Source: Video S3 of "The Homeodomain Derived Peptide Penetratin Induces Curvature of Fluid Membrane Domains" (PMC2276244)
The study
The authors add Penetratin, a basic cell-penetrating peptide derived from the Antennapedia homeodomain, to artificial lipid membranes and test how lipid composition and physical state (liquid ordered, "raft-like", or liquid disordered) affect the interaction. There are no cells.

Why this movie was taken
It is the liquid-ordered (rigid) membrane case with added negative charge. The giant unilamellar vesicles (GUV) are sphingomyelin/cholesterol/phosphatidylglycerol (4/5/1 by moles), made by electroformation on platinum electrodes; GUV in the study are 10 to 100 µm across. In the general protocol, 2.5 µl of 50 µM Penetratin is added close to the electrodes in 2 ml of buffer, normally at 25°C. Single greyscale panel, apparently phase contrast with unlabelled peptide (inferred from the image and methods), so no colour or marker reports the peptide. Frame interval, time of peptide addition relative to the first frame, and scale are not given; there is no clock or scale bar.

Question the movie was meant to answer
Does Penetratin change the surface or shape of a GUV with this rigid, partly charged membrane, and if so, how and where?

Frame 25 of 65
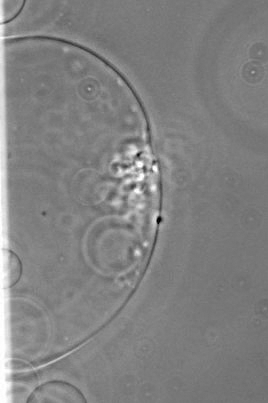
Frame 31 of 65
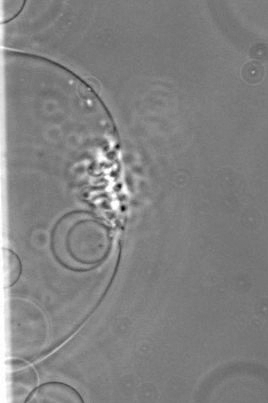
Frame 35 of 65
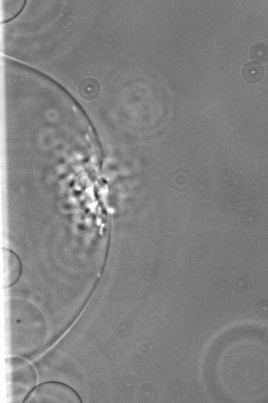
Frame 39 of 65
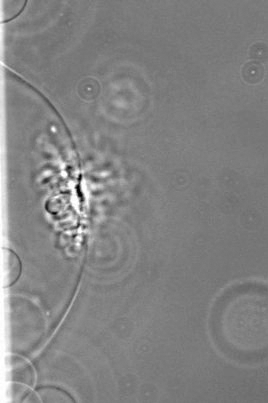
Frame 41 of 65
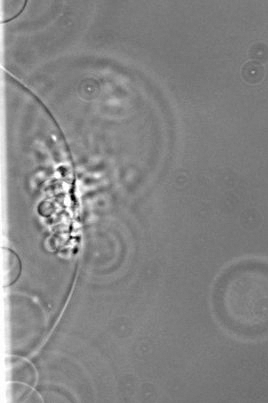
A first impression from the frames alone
The nested vesicle appears to swing across the wall about a fixed contact point. While inside the contour (clearest in frames 26-33) the inner shell lies off-centre, nearest the parent wall. After the crossing (frames 51-61) it is off-centre the opposite way, again nearest the parent's cap. Shell sizes match before and after, and in frames 31-33 the outer shell touches the wall at the same lower end of the cap where it later sits. Both shells therefore seem pinned at one site, about which the whole object flipped from lumen to exterior within about two frames around frame 36. That suggests a shared neck or adhesion patch and perhaps an outflow jet through a local opening. It is a more specific route than simple expulsion and would explain why the vesicle never drifts off with the flow.

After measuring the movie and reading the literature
Nested vesicle crosses the outline of collapsing vesicle
In one peptide-treated giant lipid vesicle, one double-walled vesicle seen within the outline shifts to outside it in about one frame and stays beside the damaged patch, but it is out of focus as it crosses, so whether it passed through the wall is untested and the claimed flip about a fixed contact is not demonstrated.

What cannot be settled comes first. This is 1 object in 1 movie, with no depth data, no visible hole, no clock and no untreated control. Passage through the wall is inferred. Three other vesicles seen within the contour were not seen to cross (by eye).

A giant liquid-ordered vesicle with 10% charged lipid collapses under Penetratin. Near its lower cap lies a smaller vesicle with two shells, which the first reader thought flipped from lumen to exterior about one pinned contact.

The crossing is real in projection. Shell radii match before and after, about 29.5 and 21 px. The centre is 1.2-1.5 outer radii inside the local wall in frames 24-34, 1.0 inside in 35, on the wall in 36, and tangent outside by 48-52. Independent fits put the main step at 27 px in one frame, with 3.4 px error in frame 36.

It crosses out of focus. Ring contrast falls to 6.6-10.8 in frames 34-40, and arcs appear on both sides of the wall in 36-37. A static vesicle stays constant, so the stage did not refocus, but the parent wall also dims in 34-35. This resembles the reader's own refuting case, passing over or under. Against that, shells and wall are sharp together in frame 31 while the object is well inside the contour; riding outside the fitted sphere would place it about five radii out of plane (inference). I favour a start in the lumen and exit through an opening out of focus, at about 50%.

The hinge is weak. The inner shell lies 6-8 px toward the wall before, but only about 2 px the other way afterwards, and near zero or opposite in frames 42, 48 and 57-59. Before crossing the outer shell does not touch the wall in projection. A test of contact position in the cap's frame failed. A shared neck is disfavoured because eversion should free the inner vesicle (inference). Staying beside the cap is seen; adhesion and an outflow jet are untested.

The other two movies show different membranes. The source paper reports patches, grape-like vesicles and collapse, not this crossing; its group scored Penetratin as non-bursting on PC/PG vesicles. Escape of an enclosed aggregate through a transient GUV pore is known, and melittin causes shrinkage and large pores. At most this is one new example of a known kind.

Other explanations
(a) Always outside, passing over or under the parent, about 25%. For: blurred crossing with arcs on both sides of the contour, then slow refocus to exact tangency. Against: sharp with the wall in frame 31 while 1.45 radii inside.
(b) The first reader's flip about one pinned contact with a shared neck, about 12%. For: it holds 1.2-1.5 radii from the retreating wall in frames 24-34 and ends beside the lower cap. Against: weak, unsustained inner-shell reversal; no projected wall contact before; everting a pocket open through a neck should free the inner vesicle, yet the nesting persists (inference). Contact position in the cap's own frame could not be measured, and an offset along depth would be hidden.
(c) Two different objects, about 8%. For: the 27 px jump coincides with weak rings. Against: matching radii of both shells; no second two-shelled object seen.
(d) Splice or refocus artefact, about 5%. Against: ordinary frame differences (5.3-6.8) and steady static vesicle. Frame interval unknown.

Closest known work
Nearest opened: PMC11481189 (passages; figure not viewed). An enclosed lipid aggregate escapes an oxidised GUV through a transient, resealing micron-sized pore; other vesicles collapse into lipid clusters. Same: an enclosed object leaves a destabilised GUV. What is left as new: a nested vesicle, a liquid-ordered charged membrane with Penetratin, and staying beside the cap, in one event and only if it truly began inside.
PMC3705284 (opened): melittin causes phased shrinkage with surface particles, and large pores in PC liposomes; no inner-vesicle exit in the passages read.
PMC1790702 (opened): same group, PC/PG GUVs; Penetratin gives tubes, vesicles and adhesion, scored negative for burst; RL16 bursts GUVs.
PMC8188222 (opened): charged GUVs collapse to tubules after poration; no expulsion passage found.
PMC11805505 (opened): cellular multivesicular vesicles release contents by membrane rupture; biological analogue only.
PMC4021875 (abstract only): nested giant vesicles made with a needle.

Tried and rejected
Defocus simulation for depth: low correlations and several depths fitting equally well; rejected. Concentric automatic ring search locked on the cap in frames 29, 35-37 and 58-61; replaced by arc-limited separate fits with bootstrap and synthetic controls. Cap lower-end measurement to test a fixed contact: failed, it followed the wall to the window edge (329 of 330), so not used. Scale from the Fig 2H bar: not shown to be this movie or magnification, so lengths stay in pixels. Cap area (7977 px in frame 34, 8364 in 36) does not separate the routes. My first version said the wall stays dark throughout; it dims in frames 34-35, and this is corrected.

